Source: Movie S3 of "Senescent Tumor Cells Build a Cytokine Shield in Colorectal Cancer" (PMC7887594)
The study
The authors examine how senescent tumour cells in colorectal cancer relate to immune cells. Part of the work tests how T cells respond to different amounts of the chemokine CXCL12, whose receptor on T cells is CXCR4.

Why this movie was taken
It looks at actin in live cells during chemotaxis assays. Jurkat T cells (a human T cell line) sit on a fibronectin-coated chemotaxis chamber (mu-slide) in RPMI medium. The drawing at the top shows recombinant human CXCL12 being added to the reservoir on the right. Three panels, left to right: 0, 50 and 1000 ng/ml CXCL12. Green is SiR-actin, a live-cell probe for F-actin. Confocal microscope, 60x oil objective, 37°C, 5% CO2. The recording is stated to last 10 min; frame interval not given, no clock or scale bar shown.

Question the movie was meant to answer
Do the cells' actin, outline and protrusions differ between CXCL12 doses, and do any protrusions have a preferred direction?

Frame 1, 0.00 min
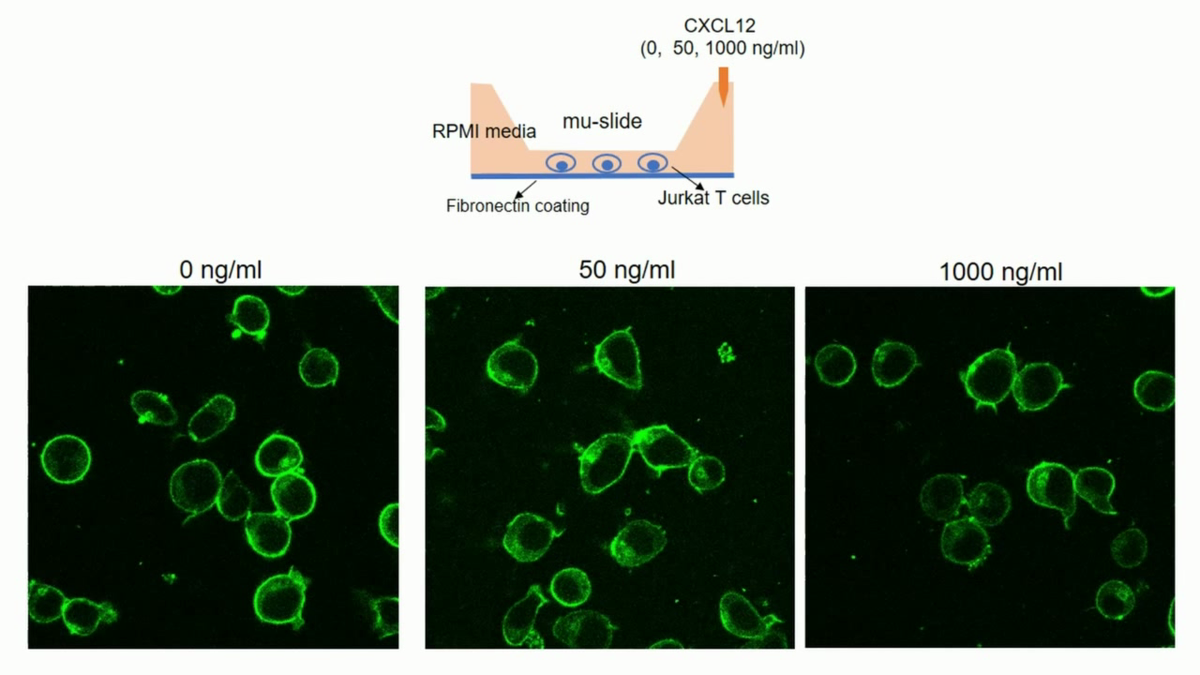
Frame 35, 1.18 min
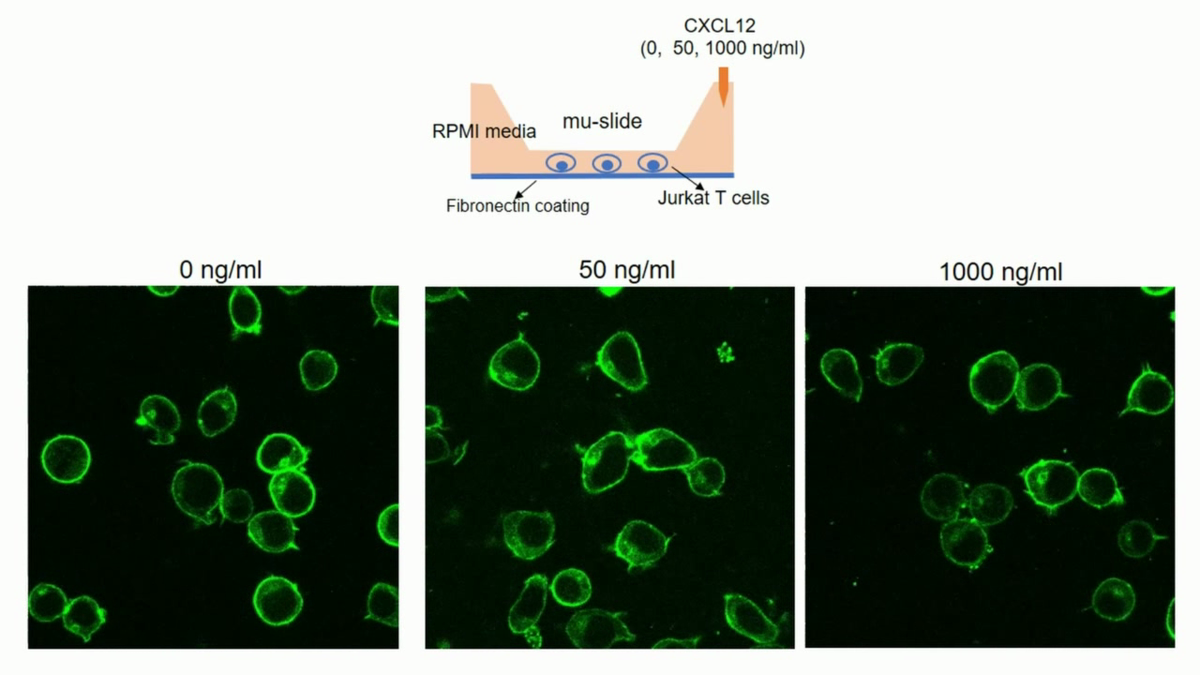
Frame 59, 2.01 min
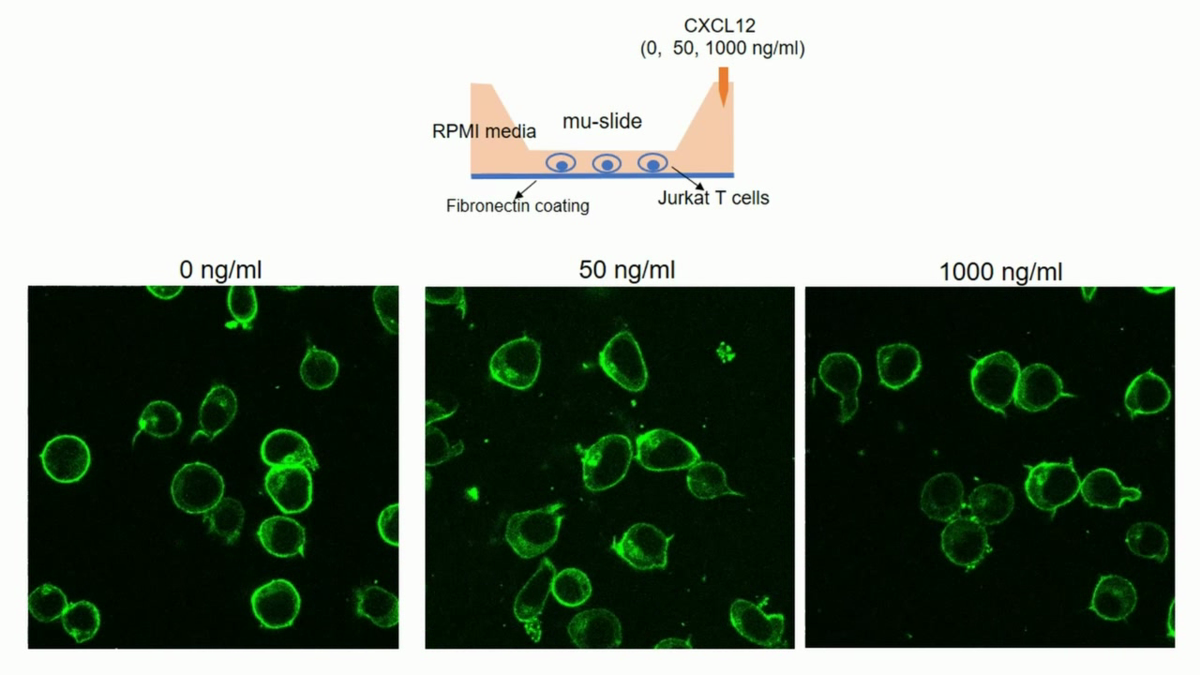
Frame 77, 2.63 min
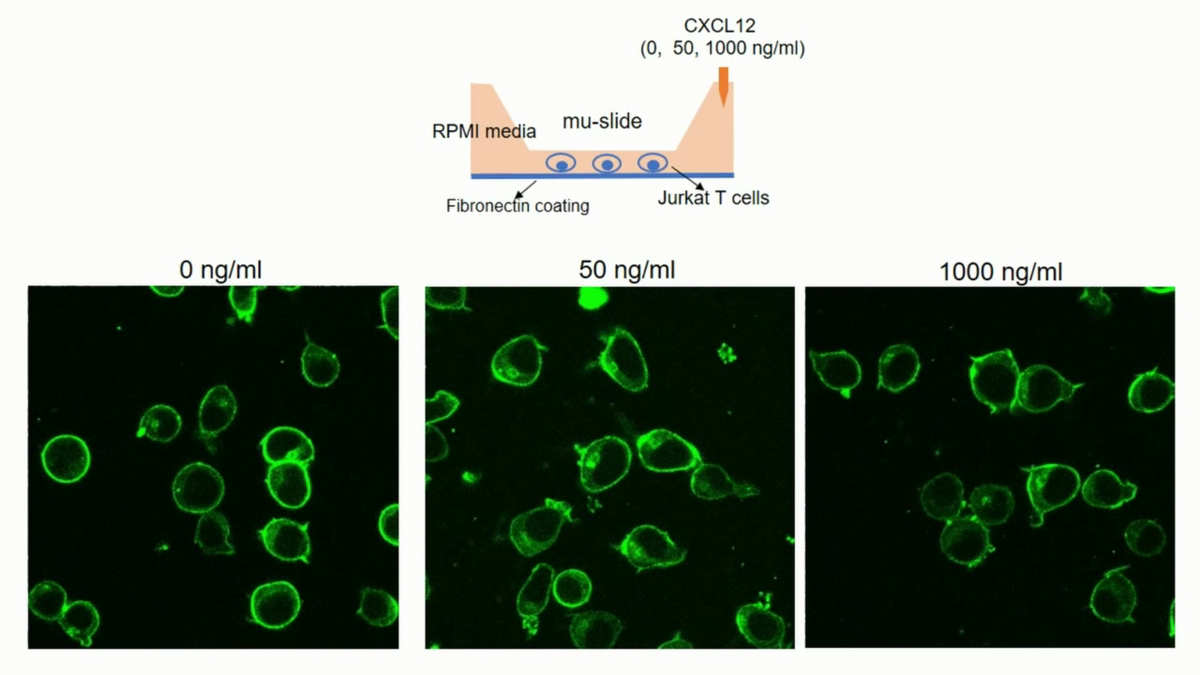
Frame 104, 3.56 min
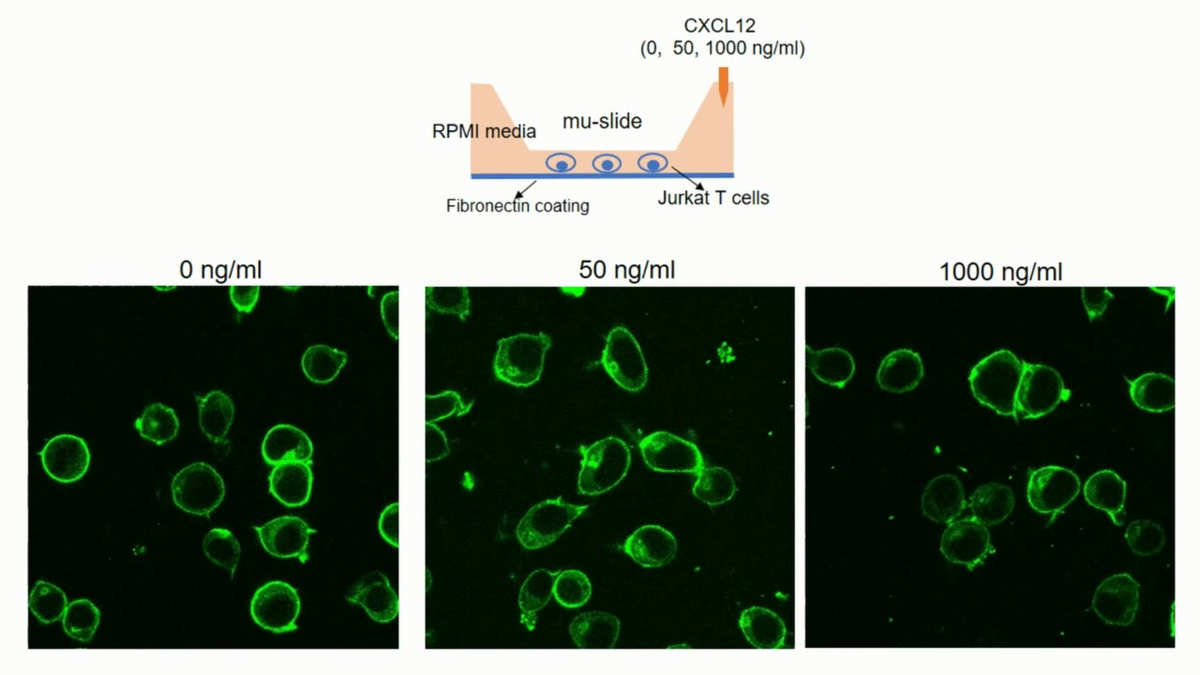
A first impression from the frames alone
The rear is held for 10 min while the front is rebuilt every 20-60 s. Seen: internal F-actin stays on the side away from the reservoir in most 50 ng/ml cells from first to last frame. Their reservoir-side spikes, ruffles and horns meanwhile form and collapse repeatedly (frames 77, 196, 217, 290). Without CXCL12 the internal actin direction is mixed; at 1000 ng/ml it leans the same way as at 50. Known: migrating T cells usually carry the centrosome behind the nucleus. Inference: the chemokine may be read out by a slow rear or centrosome axis rather than by choosing individual protrusions, so scoring protrusions alone would miss the response. The axis is already present at frame 1, so its origin is not seen and a field difference is possible.

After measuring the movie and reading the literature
T cells keep their rear while fronts flicker
Over ten minutes, T cells near a chemical attractant kept their inner actin patch mostly on the side away from the source while surface spikes on the near side came and went in about half a minute, but cells without attractant did much the same, so this looks like ordinary T-cell polarity.

The proposal needs tests this movie cannot supply: a labelled centrosome, a reversed or uniform chemokine, CXCR4 blockade, and several fields per dose. The one test that could be run, direct comparison of doses, did not support a chemokine effect. What remains is a sound description of polarised T cells.

A crawling T cell usually carries its nucleus forward and its centrosome and much cytoplasm behind. The first reader saw that at 50 ng/ml the inner actin stays away from the reservoir while spikes keep changing. After repeated frames are removed, 121 images about 5 s apart remain. In 8 of 9 tracked cells the inner signal lies in the left half, and seven followed almost throughout hold their direction tightly. Protrusions on the reservoir side lose half their correlation in 15-40 s in 7 of 8 cells; the eighth gives 210 s. The inner pattern outlives them in 8 of 8. Some left-side tufts are long-lived, so only the reservoir side is rebuilt quickly. One cell shows all this by eye.

The two-speed behaviour is not specific to CXCL12. Without chemokine the inner pattern again outlives right-side protrusions in 8 of 8 cells, with a similar protrusion half-time of 20 s. The patch does look steadier at 50 than at 1000 ng/ml (p 0.009, uncorrected), but not than at 0 (p 0.16). Patches point left in 10 of 11 cells at 1000 and 8 of 13 at 0; compared with 0, neither dose differs significantly (p 0.15 and 0.22). The axis is present in the first 30 s, so its cause is not seen; flow or loading history remains possible.

Ordinary polarity explains this best. At 50 ng/ml the patch trails the direction of travel in 8 of 8 cells within 65 degrees, better than shuffled cells (p 0.004). This link is absent at 0 and 1000, where few cells move. That the patch is centrosomal is inferred; it may partly be cytoplasm beside the nucleus.

CXCL12-stimulated CEM T cells are known to keep the centrosome in a stable uropod with lamellipodia in front, and fast-front, slow-rear memory is described in amoeboid cells. The source's Fig. 4D displays a steady inner patch with a changing protrusion but comments only on lamellipodia; Fig. S5C scores only their presence. Whether the centrosome follows a gradient is raised as a question elsewhere. This movie does not answer it.

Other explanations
The rivals below overlap and are not exclusive.
1. Chemokine is read by a slow rear/centrosome axis rather than by choosing protrusions (about 8%). For: 8 of 9 and 10 of 11 patches point away from the reservoir; transient protrusions at 50 have no mean rightward bias (mean x 0.02, 4 of 8 cells net right). Against: axis already set at frame 1; panels not significantly different; the protrusion average is contaminated by rear tufts and neighbours; Fig. 4D and text report protrusions towards CXCL12.
2. Field or handling difference, such as flow or loading history, as the cause of the alignment (about 25%). For: one field per dose, axis set at the start, 1000 ng/ml aligned although the paper reports lost directionality. Against: rightward migration at 50 agrees with the paper's separate tracks (Fig. 4B, 75 of 75 right).
3. The patch angle reflects cytoplasm beside an off-centre nucleus rather than enriched F-actin (about 50% as a contributor). For: the measure cannot separate them. Against: hot spots are 2.0-3.5 times the brighter cytoplasm at 50 ng/ml, but they are 1.7-4.3 times at 0 and 1.8-5.1 times at 1000, so they are not dose-specific; cortex or protrusion pixels may enter this ratio.
4. Persistence contrast made by smoothing or feature width (about 5%). Against: single-direction analysis and the long-lived-tuft control.

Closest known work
NEAREST: PMC2808253 (passages opened). CXCL12-stimulated CEM T cells on ICAM-1 have the centrosome behind the nucleus in a stable uropod that sets the migration axis, with lamellipodia in front. Same: stable rear and active front in a T-cell line under CXCL12. Differs: uniform CXCL12, ICAM-1, no lifetimes in the passages read. Left as new: only the numbers for Jurkat on fibronectin (front tens of seconds, inner patch minutes).
PMC7877599 (passages opened): about 20 s pseudopod memory plus about 2 min rear-myosin memory, similar types reported in neutrophils. Same: fast front, slow axis. Differs: mainly Dictyostelium.
PMC8595366 (passages opened): the rear of strongly polarised neutrophil-like cells resists new receptor input. Differs: optogenetics in channels.
PMC12457651 (passages opened): after uniform CXCL12 the polarity axis is correlated with centrosome position (SiR-actin, CEM and primary T cells); what happens in a gradient is left as a question. Differs: onset of polarity; there the cortex opens near the centrosome.
Seen only as search results: PMC4802043 (centrosomal actin in lymphocytes); PMC3096608 and PMC2729408 (self-generated pseudopods biased by attractant).

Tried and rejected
A first polar-kymograph script returned no output and was rerun in faster form. Repeated frames were removed before lifetimes were measured. The chosen 8-cell direction comparison was replaced by all usable tracks, which weakened the dose contrast. Net protrusion direction was rejected as a quantitative result because rear tufts and neighbour contacts contaminate it. Global registration was not used for drift because moving cells may dominate it; fixed debris was used at 50 ng/ml. Dose effects on persistence were tested: none against 0 ng/ml, one uncorrected difference between 50 and 1000. Three searches aimed at T-cell rear-axis alignment in a gradient found no report, which is not proof of absence.

